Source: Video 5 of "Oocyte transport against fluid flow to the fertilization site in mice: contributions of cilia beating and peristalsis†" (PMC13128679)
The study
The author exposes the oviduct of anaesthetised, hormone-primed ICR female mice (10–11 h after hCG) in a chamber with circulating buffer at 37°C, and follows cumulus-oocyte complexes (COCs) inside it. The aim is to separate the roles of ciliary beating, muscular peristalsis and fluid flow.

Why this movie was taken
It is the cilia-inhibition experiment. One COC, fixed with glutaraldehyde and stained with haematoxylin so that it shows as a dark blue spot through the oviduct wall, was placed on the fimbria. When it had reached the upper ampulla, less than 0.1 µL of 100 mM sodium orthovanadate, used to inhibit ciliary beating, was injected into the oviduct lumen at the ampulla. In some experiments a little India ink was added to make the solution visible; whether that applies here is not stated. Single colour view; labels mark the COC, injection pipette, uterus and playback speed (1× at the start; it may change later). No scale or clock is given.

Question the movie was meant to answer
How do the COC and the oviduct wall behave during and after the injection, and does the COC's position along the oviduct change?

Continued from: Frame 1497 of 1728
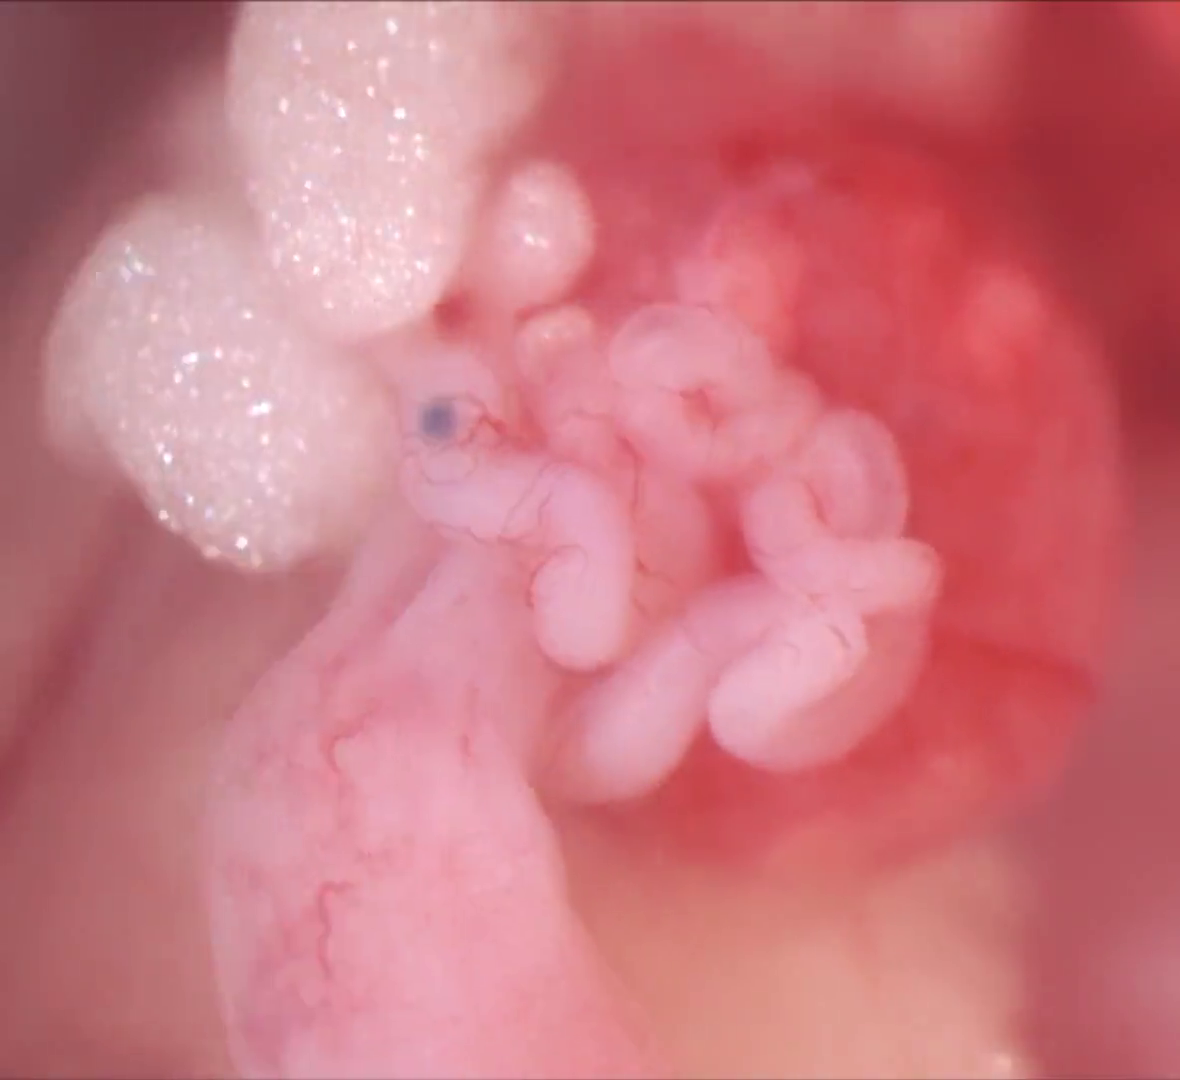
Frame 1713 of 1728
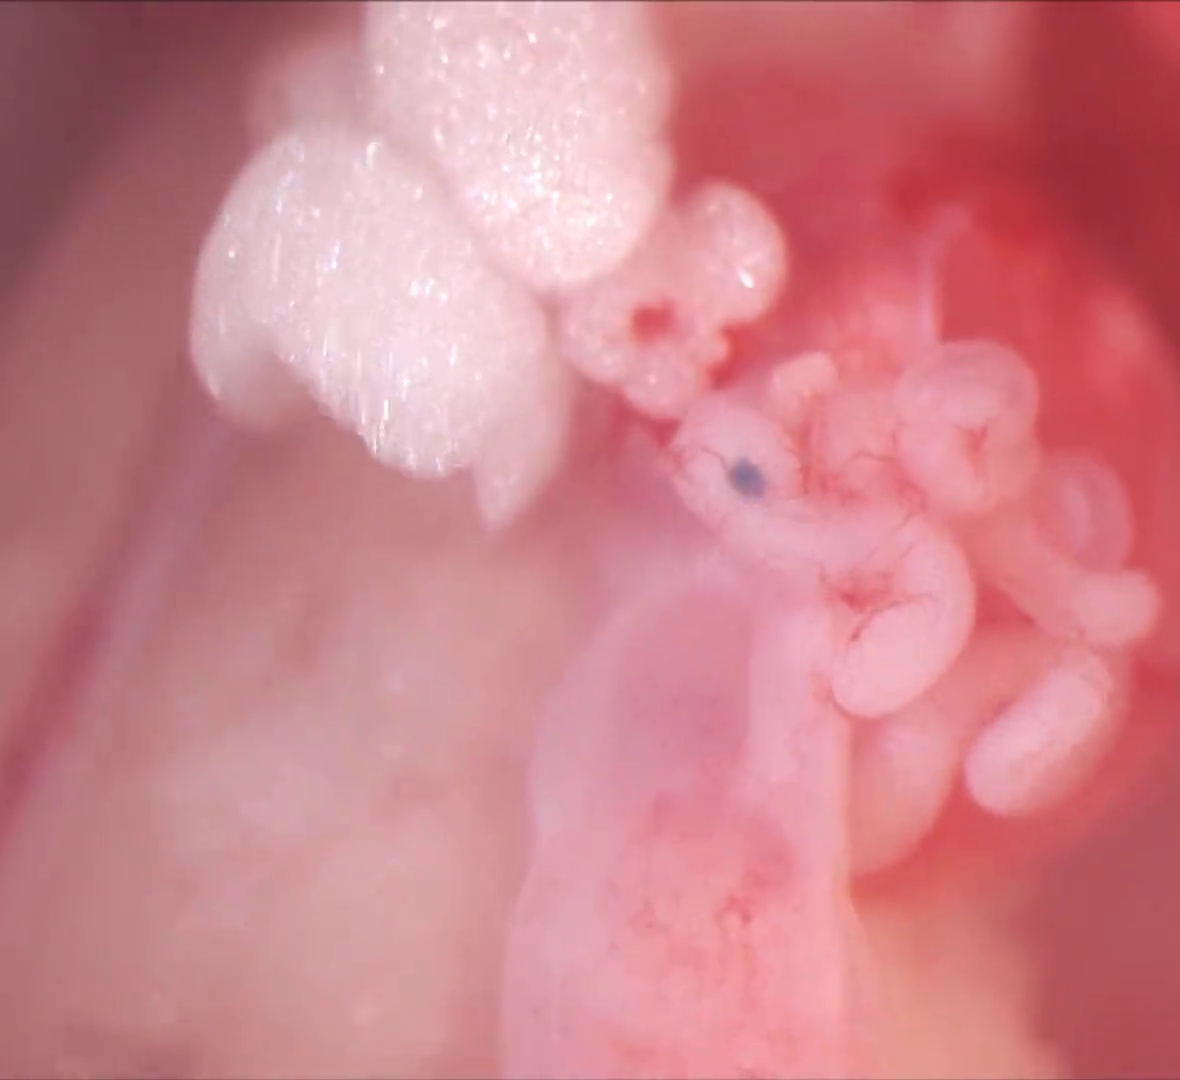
The lower ampulla goes on beating to nearly the end of the movie, and the upper ampulla still retains the COC. The horn first completes its return to upright by about frame 1516, rolling the oviduct and fat over a still background in one continuous movement.

After that the hanging limb curls and uncurls with its inner angle opening about every 23 frames, some eight times. With the 4× mark this is about 94 real-speed frames, close to the rhythm soon after the injection. The COC's loop is shifted sideways in step with each opening, but the fat does not share the timing, and the horn makes no large swing. Rhythmic smooth muscle in the ampullary wall or mesosalpinx, tugging the tube upstream, explains this better than sway or the horn's swings; a small uterine pull is not excluded. No constriction travels along the tube.

The COC rides with its loop and keeps its place among the surface vessels, making no net approach to the bend. Repeated wall movement without transport fits vanadate-stalled cilia, yet adhesion and vanadate's effects on muscle or secretion remain unexcluded.

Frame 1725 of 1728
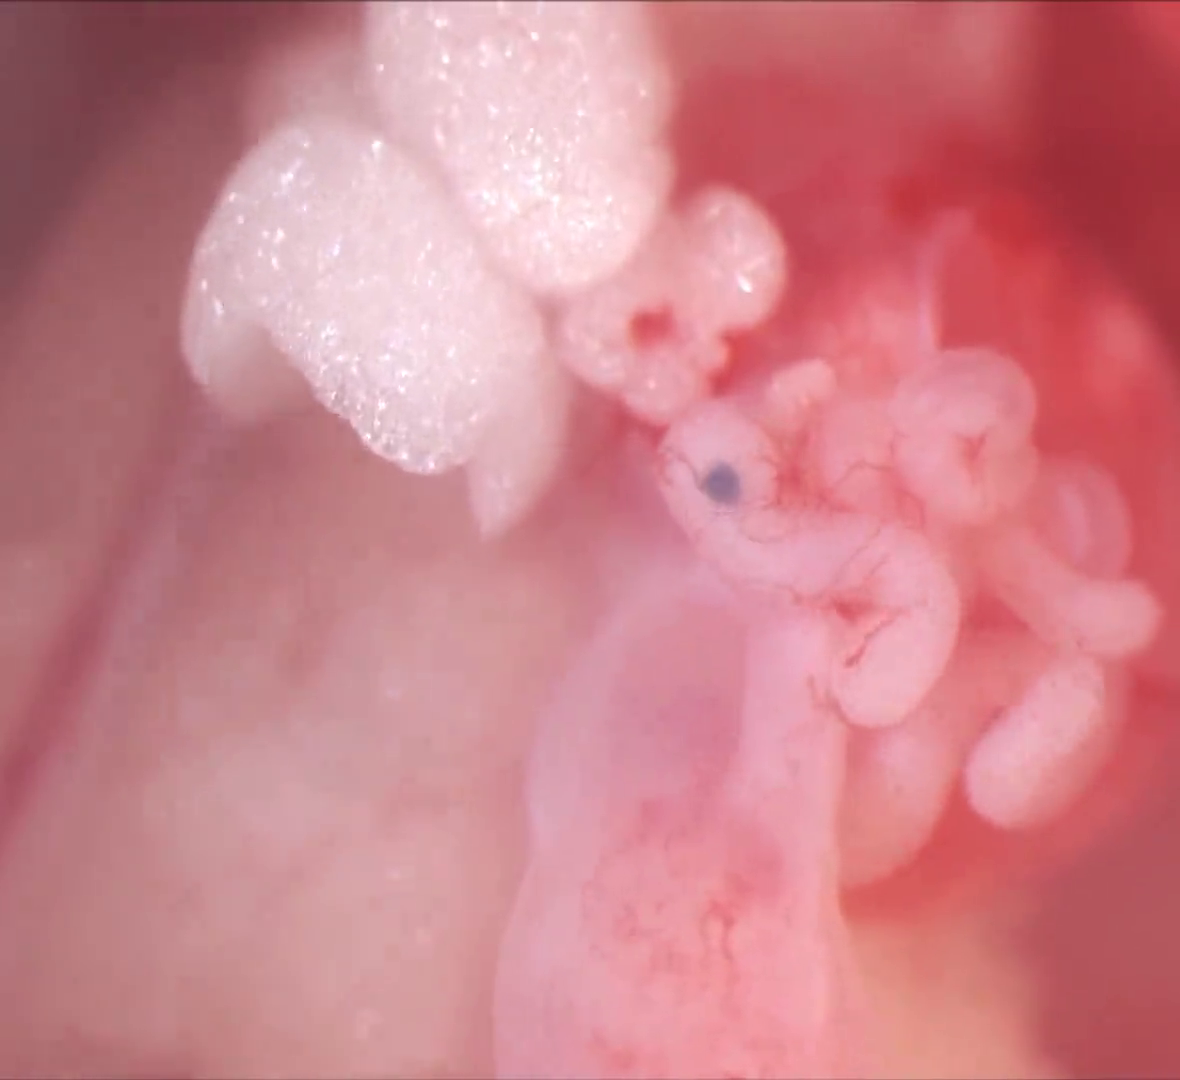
The upper ampulla still holds the COC as the movie ends, with no visible advance. The lower ampulla opens its bend once more, near frame 1717, and the COC's loop and the horn shift briefly with it before settling back. The timing is that of the next beat in the rhythm already running, so at least part of this jolt probably comes from the tube's own muscle, with breathing added.

The lower limb looks slimmer as its inner vessels open into a wedge, as in earlier beats; roll may contribute. No constriction travels along the tube. The COC's outline changes a little while the image is slightly blurred, then it lies beside the same vessels as before, so neither forward nor backward transport can be claimed.

Over the whole movie, the wall repeatedly bends without moving the COC out of its loop. This fits a need for ciliary drive, with dynein probably blocked by vanadate. Ciliary beating was never resolved here, however, so adhesion of the fixed COC or other effects of vanadate remain possible without a vehicle control.

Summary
The mouse ampulla can move a COC with cilia, smooth muscle and luminal fluid. A fixed COC contributes no motion of its own, so it reports what these forces achieve. The COC starts in the upper ampulla. Forceps pressing its loop expose it at about frames 145–160, it is then hidden, and it returns in the same loop by about 346–393.

At about 433 a faint tint, probably ink, marks the vanadate leaving the pipette at the arch. By 445 it has run upstream into the limb next to the COC's loop. The pipette leaves at 460–470, and the tint clears between about 550 and 565. Afterwards the lower ampulla beats rhythmically: about every 88 frames at real speed (490–736) and every 21–24 frames once playback is marked 4×, so the rhythm hardly changes to the end. The fat bobs about every 18 real-speed frames, probably breathing. Separately, the uterine horn swings over and back five times, starting near 187, 736, 1039, 1222 and 1477. No constriction visibly travels along the tube.

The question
The COC made no net advance after the injection. From about frame 930, outside the swings, it keeps its place among the loop's surface vessels to within about a quarter of its diameter. The wall did not stop: the bend beat about twenty times in the stretches that could be timed, and probably about forty in all, without moving the COC onward.

Companion movies sharpen this. With peristalsis inhibited (Video 4), a similarly stained COC travels from an upper loop to the lower ampulla in about 1,660 frames, and in Video 1 one also reaches the lower ampulla. In Video 6, motion along the ciliated border falls to well under half by the 2-minute mark after vanadate. Together these support ciliary drive as the force missing here, and make adhesion of a fixed COC as such less likely. Still missing are ciliary arrest shown in this oviduct, a vehicle injection, and steady transport of this COC beforehand. Vanadate also contracts smooth muscle (rat aorta, PMC5343929), so the beating may not be purely spontaneous.

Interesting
1. The ampulla's beat keeps nearly the same period from shortly after vanadate to the end, and each beat shifts the COC's loop but not the COC within it. Local beating may shuttle the tube without propelling cargo. Confidence is high for the rhythm, moderate for a muscular source. Blocking muscle with a relaxant after vanadate, and timing the beat before injection, would test it.

2. The tint runs upstream, stays for about 100 frames, then clears in about 15 as the bend opens (433–565), while the COC stays. Muscle-driven flow may pass the complex without carrying it. Confidence is low, as the tint is faint. Co-injecting fluorescent dextran and beads, with vehicle or vanadate, would separate flow from dilution.

3. The horn's five swings are alike, one precedes the injection, and no forceps are visible during them. They may be uterine contractions pulling the oviduct through the mesosalpinx, or movements of the animal. Confidence is high for the repetition, low for the cause. Recording horn tension with breathing, or pinning the horn, would distinguish them.

